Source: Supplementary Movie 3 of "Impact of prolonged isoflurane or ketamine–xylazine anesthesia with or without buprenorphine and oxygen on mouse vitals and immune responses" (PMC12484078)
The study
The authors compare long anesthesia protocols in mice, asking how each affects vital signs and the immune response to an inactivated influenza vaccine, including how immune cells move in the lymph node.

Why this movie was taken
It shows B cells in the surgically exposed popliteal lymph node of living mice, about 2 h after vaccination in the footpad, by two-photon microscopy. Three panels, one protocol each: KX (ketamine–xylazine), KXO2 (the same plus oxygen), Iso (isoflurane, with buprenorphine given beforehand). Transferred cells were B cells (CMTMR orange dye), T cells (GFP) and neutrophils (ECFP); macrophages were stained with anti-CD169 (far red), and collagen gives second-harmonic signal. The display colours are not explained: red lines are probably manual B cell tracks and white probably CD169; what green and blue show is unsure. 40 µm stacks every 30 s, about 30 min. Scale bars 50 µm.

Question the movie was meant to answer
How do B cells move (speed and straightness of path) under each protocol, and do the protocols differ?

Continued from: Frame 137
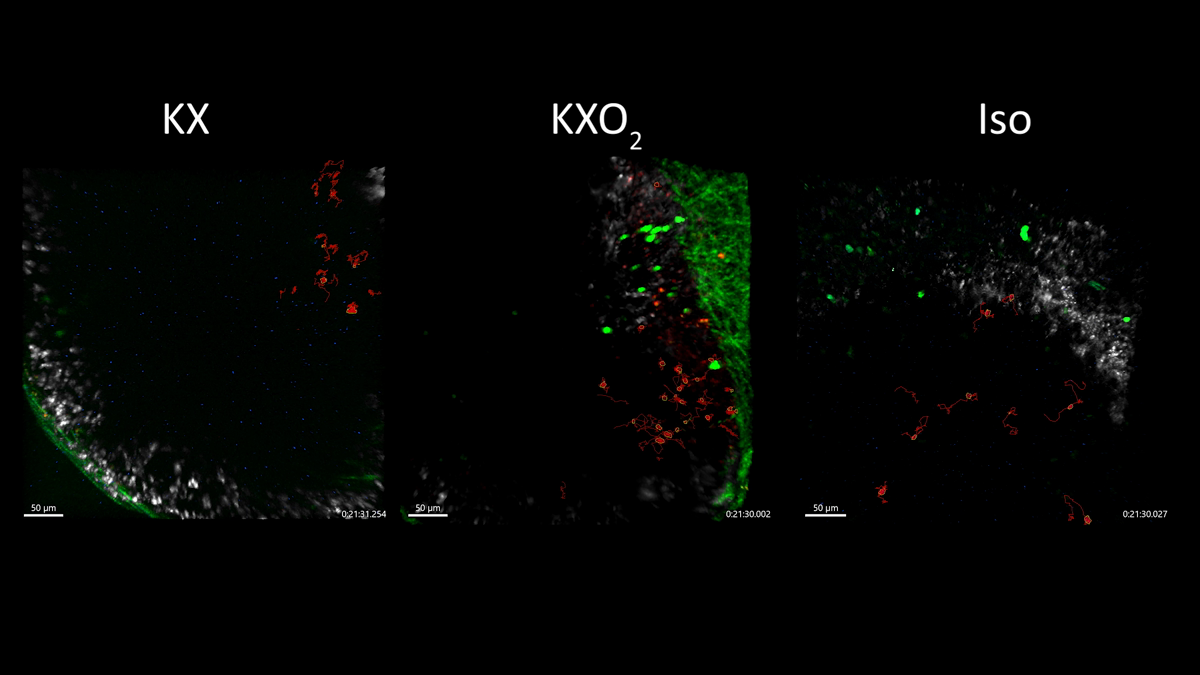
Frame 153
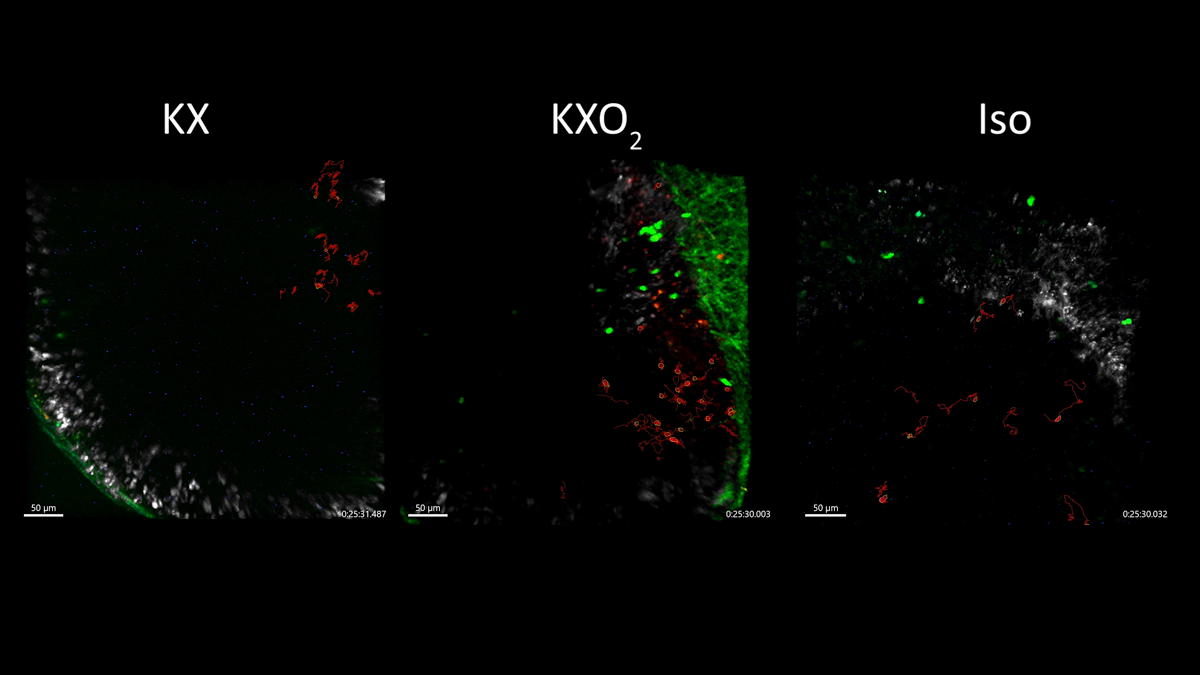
A labelled cell at the KXO2 capsule edge is now clearly crawling. It lengthens at about 22.5 min, then slides along the inner face of the capsule for about 25 µm over the interval, roughly 6 µm/min, while isolated neighbours stay put. That strengthens my earlier hint that it was motile. The steady course suggests it follows the sinus wall or capsular fibres; its speed fits either a T cell or a neutrophil.

The KXO2 row is reorganising. Its capsule-side cell comes away at about 22.5–23 min and edges onto the capsule, and from about 24.5 min the inner cells bunch into a tight clump. This may be contact between cells, but similar bunching reversed before, so it needs to persist.

In Iso, the large cell above the macrophages is replaced within 30 s by a rounder one about 40 µm away, which then stays. That is too fast for crawling, so a depth change or flow is likelier. The KX macrophages go on dimming, with only a slight upturn at the end.

The Iso B cell nearest the macrophage band resumes travel along its long path, about 23 µm in 4 min, and one lying against the band shifts about 15 µm. KX and KXO2 cells stay within a few micrometres. The deep Iso runner's marker disappears after about 23 min, as it leaves the field.

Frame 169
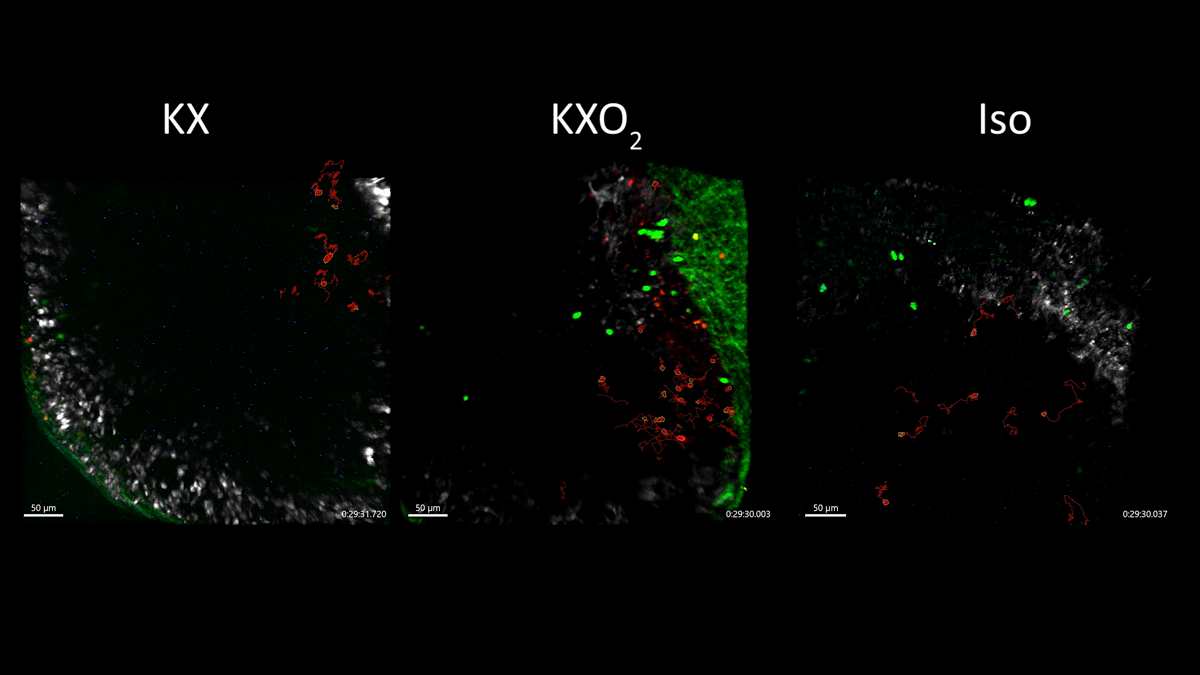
A labelled cell in KXO2 is now leaving the macrophage zone and crawling into the node interior. It covers roughly 40–45 µm in 4 min, about 10 µm/min, stretching at around 28 min and then becoming compact again, while its nearest labelled neighbour stays put, so tissue drift cannot explain the path. This speed and repeated shape change fit a T cell in the paracortex-like interior, though a neutrophil remains possible.

Labelled cells also come and go at the capsule. The capsule-edge cell beside the B cells that was crawling earlier has stopped. Another moves along the capsule margin toward the row, about 20–25 µm between 26 and 28.5 min, and then halts short of it. The cell that came away from the row fades by about 27 min. The remaining row loosens and bunches again without dispersing. The mixed-signal cell over the capsule flickers and then stays bright from about 27.5 min, perhaps dye-bearing debris in a phagocyte.

KX macrophages brighten within about a minute after 25.5 min and their band broadens, too fast for new cells or stain, so the imaged depth probably shifted. In Iso, the B cell nearest the band advances another 20 µm and one lying against it moves about 18 µm into the interior. KX and KXO2 cells move about 13 µm at most. The longer Iso moves remain suggestive, but ranking protocols needs measured speed and straightness from more cells and mice.

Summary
The lymph node places CD169+ macrophages (probably the dense band) along its lymph-facing edge, where they can capture vaccine antigen, while B cells search the tissue within by crawling and turning. Most KX and KXO2 B cells moved within folded paths, with exceptions: one KXO2 cell ran about 40 µm almost straight in the first 7.5 min, and another crossed the tangle. Iso B cells travelled more, in bouts separated by pauses. One covered about 35 µm at 10.5–14.5 min, another advanced repeatedly from the macrophage band into the node, and the deepest climbed from 12 min, turned, and ran back after 18.5 min at about 8–10 µm/min.

Other labelled cells were more conspicuous in KXO2. A row beside the macrophages lost one cell at about 8.5–9 min, gained others by 15 min, lost its capsule-side cell after 22.5 min and otherwise persisted. One cell crawled along the capsule at 22.5–25.5 min, and another moved toward the interior after 25.5 min at about 10 µm/min. CD169 signal fell in all three panels, most in KXO2 and Iso, and rebounded abruptly in KX after 25.5 min. The brief KX brightening at 17 min was probably stray light.

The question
The movie answers it partly. B cells crawl under all three protocols, so none abolishes motility. Following the projected markers with smoothed positions, typical Iso cells move at about 4 µm/min, against about 2.5 in KX and KXO2. In 5 min they end about 14 µm from where they began, against about 5 µm. An immobile dye-bright cell gives about 1 µm/min and 2.5 µm, so the Iso difference exceeds drift. The Iso cell near the macrophage band ends about 65 µm from its start. Oxygen produces no obvious change from KX. All these are slower than the roughly 8 µm/min reported for B cells in popliteal nodes [PMC9627044], though projection and smoothing lower them. Straightness is less clear: the straightest run is in KXO2, and one of the longest Iso runs doubles back. Iso has fewer than ten tracks, the regions differ, buprenorphine is paired only with Iso, and each protocol has one panel, so Iso moves farther in this movie but a protocol effect is not established.

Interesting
1. A row of labelled cells persists beside the KXO2 macrophages while individuals leave and join. They may share a vessel, stromal fibre or local attractant. Neutrophils elsewhere mostly cluster in this node about 2 h after influenza vaccination [PMC6881817], which fits the timing, but this row does not keep growing. In Iso, two cells carry a second emission and are probably neutrophils, the others T cells; KXO2 shows no such signal. I am confident of the row, unsure of its cause or cell type. Separating the GFP and ECFP signals, labelling vessels and stroma, and blocking integrins would test this.

2. Untracked dye-bright cells beside the KXO2 capsule, and one over it throughout, hardly move, while some tracked B cells nearby crawl; others over the capsule fade by about 9–10 min. They may be damaged B cells or phagocytes that ate them. The immobility is fairly clear, the identity is not. A death dye and a phagocyte marker, with a genetic B cell reporter, would distinguish these.

3. CD169 signal declines steadily, to roughly a fifth or less of its starting area in KXO2 and Iso. Inactivated influenza has been reported to kill lymph node macrophages, but 12 h after vaccination [PMC6413714]. The abrupt KX rebound shows that depth matters, and dye fading would also give a smooth fall, so my confidence in loss is low. Deeper stacks, a death dye, a bleaching control and unvaccinated controls would test it.

